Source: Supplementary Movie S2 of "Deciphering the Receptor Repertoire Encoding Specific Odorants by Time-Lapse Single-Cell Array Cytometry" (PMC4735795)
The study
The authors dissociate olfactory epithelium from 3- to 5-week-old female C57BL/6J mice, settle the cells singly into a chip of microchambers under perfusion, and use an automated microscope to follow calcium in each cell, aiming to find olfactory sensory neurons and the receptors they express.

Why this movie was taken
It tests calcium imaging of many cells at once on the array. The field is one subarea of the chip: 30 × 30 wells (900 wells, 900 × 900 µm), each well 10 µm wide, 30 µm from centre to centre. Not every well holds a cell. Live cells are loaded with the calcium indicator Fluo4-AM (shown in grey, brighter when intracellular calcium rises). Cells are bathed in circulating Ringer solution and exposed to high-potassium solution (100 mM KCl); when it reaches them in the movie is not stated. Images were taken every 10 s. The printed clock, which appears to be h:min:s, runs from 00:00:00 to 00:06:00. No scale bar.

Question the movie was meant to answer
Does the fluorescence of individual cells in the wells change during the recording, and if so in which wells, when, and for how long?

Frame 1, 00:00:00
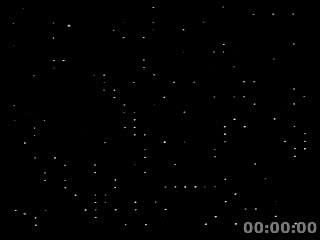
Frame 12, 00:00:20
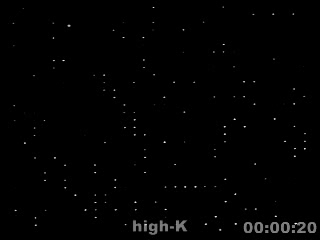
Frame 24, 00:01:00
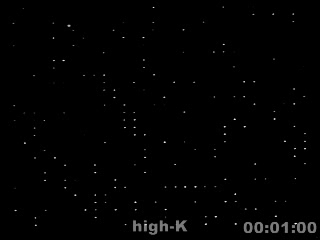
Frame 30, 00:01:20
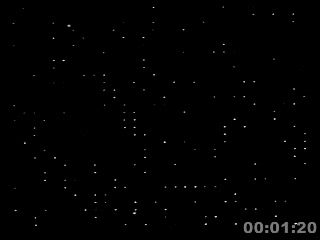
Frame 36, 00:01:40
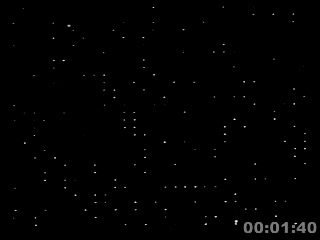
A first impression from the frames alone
One cell combines a late potassium response, slow recovery and an unprompted second rise. Seen: this cell is faint at the start and still faint at 00:01:00, when most responders are already up. It is clearly brighter by 00:01:20, stays visible through about 00:03:00 when many responders are nearly dark, then sinks. It climbs again in steps from 00:04:40 to its potassium peak, holds through about 00:05:40 and falls by 00:06:00. No stimulus is marked and its neighbours stay flat. The earlier notes describe a late responder and a second riser separately; the close-ups suggest they are the same cell. Inference: one property could explain all three traits, such as weak calcium extrusion, store release with store-operated entry, slow pacemaker-like firing, or a leaky membrane repairing itself. The later fall argues against simple one-way lysis but does not exclude gradual dye loss.

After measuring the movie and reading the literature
One nose cell brightened again without a stimulus
In one of 29 potassium-responding wells, a dye-loaded cell from mouse nasal tissue answered about 15-20 seconds late, faded, and about three and a half minutes after its first peak brightened again to the same height with no stimulus marked; the cause was not tested.

No test in this movie can show why the cell rose again: there is no co-dye, viability dye, channel or store test, unstimulated run or raw image. What can be checked is whether it rose, how rare that is and whether its three traits belong together.

High potassium depolarises olfactory sensory neurons and lets calcium in. Most of 29 responding wells brightened by about 1:05 and were half recovered by about 2:00. One well reached only 38% of its response in that first interval, peaked at about 1:30, sank until about 4:40, climbed in three steps to its potassium peak, held until about 5:45 and fell. It is the only one of 29 responders to do this, and no cell-like equivalent was found among 139 other spots. The rise is 249 units; the next largest in the late window is 96.

The spot does not move or grow, and no particle comes near. Neighbours are not perfectly flat: two cells about three wells away changed by some 50 units, roughly a tenth of their brightness, in the same period. Other sudden jumps in this movie proved to be smears or passing particles. A small shift in depth cannot be excluded.

Do the traits belong together? Six of 29 responders are similarly late, and ten retain as much or more signal at 3:10. Lateness does not predict a second rise. Slow recovery does at first (rho 0.49 without this cell), but not among the 13 cells whose traces are not clipped to zero (rho 0.18), a small sample. In Movie S1 one of ten cells, KF14-12, is late, slow and rises again by 18%. A shared property is possible, not shown.

A spontaneous calcium transient is the likeliest reading, at about 55%. One cell in Movie S3 brightens unprompted, with debris beside it at onset. In Fig. 6a, one of six plotted cells, HF 03-12, rises again after potassium with nothing marked. Against it, none of 29 responders rose before potassium in a short window, and none of nine cells in Fig. 4b rose again until potassium was re-applied.

Published work offers ordinary causes: fluo-4 can itself provoke spikes in other neurons, and slow sodium-calcium exchange delays recovery. Neither was tested here.

The nearest known case is therefore in the source paper, plotted but not discussed in the passages read. What is new is one cell that joins a late response to a reversible full-height second rise. A potassium-triggered later event as a real phenotype stands at about 8%.

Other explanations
1. One shared property (slow extrusion, store refilling and entry): about 20%. For: KF14-12 (1 of 10); across responders, slow recovery correlates with second rise even without this cell (n = 28, rho 0.49, p 0.008; also without [195,95], n = 27, rho 0.43, p 0.025). Against: that correlation is largely accounted for by the zero-clipping of dim cells: with the 14 clipped cells removed, n = 13, rho 0.18, p 0.55 (small sample), and given the trough level the partial value is 0.20 (given starting level it is 0.40). Lateness and slow recovery are not correlated (p 0.26-0.48). HF 03-12 rises again after a prompt response.
2. Fluo-4 buffering provoking spikes, or a stressed cell leaking and resealing: about 15%. For: fluo-4 spikes of 10-100 s in another neuron; 57.8% viability in wells. Against: reversible, so not simple lysis. Untested; can overlap with the first explanation.
3. Local second exposure to potassium or a neighbour's product: about 5%. For: circulating solution; two cells 2.7 and 3.5 wells away changed slightly over the same period. Against: the other 28 responders show no matching rise, no label.
4. Artefact (axial movement, debris settling, codec): about 5%. Other sudden jumps in this movie are smears or debris. Against: three successive steps, steady centroid and area. Small axial movement cannot be excluded.

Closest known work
NEAREST, PMC4735795 (source, opened): HF 03-12 in Fig. 6a. Same: dissociated mouse olfactory cell, Fluo4, 100 mM KCl, near-complete recovery, unmarked second rise. Differs: prompt fast first response, earlier odorants, second rise still high at the end. LEFT AS NEW: only that one cell in S2, never given an odorant as far as the movie shows, joins a late first response with a reversible full-height second one.
PMC2835761 (opened): fluo-4 AM induces 10-100 s calcium spikes in suprachiasmatic neurons; same dye and time scale, other neuron, no potassium pulse.
PMC2621343 (opened): KCl transients in olfactory knobs decay with tau 20.1 s (wild type) and 28.7 s (OMP knockout), implicating Na/Ca exchange; bears on slow recovery, no second rise in passages read.
PMC10795008 (opened): ATP gives oscillatory or transient responses in primary olfactory epithelium cultures; needs ATP.
PMC7985084 (opened by keyword): review, context only. PMC2657192 and PMC2995154 could not be opened; not used.

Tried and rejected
Different wells for the late response and second rise: rejected. Lateral movement, debris and field-wide brightness: not supported. The extraction does find debris elsewhere, e.g. [221,236] at frames 36-41 and [164,270] near frame 90. Solution front: no spatial trend. [112,134] as a second example: rejected, smear at frame 138. [39,211] and [137,193] as spontaneous cells: rejected, brief spots. Lateness linked to second rise: not significant (all 29, p 0.09; without this cell, p 0.19). Slow recovery linked to second rise: significant at first, lost in the unclipped subset. Earlier statement that neighbours change by at most 15 units: withdrawn. The responder count is automatic and one or two traces are doubtful.

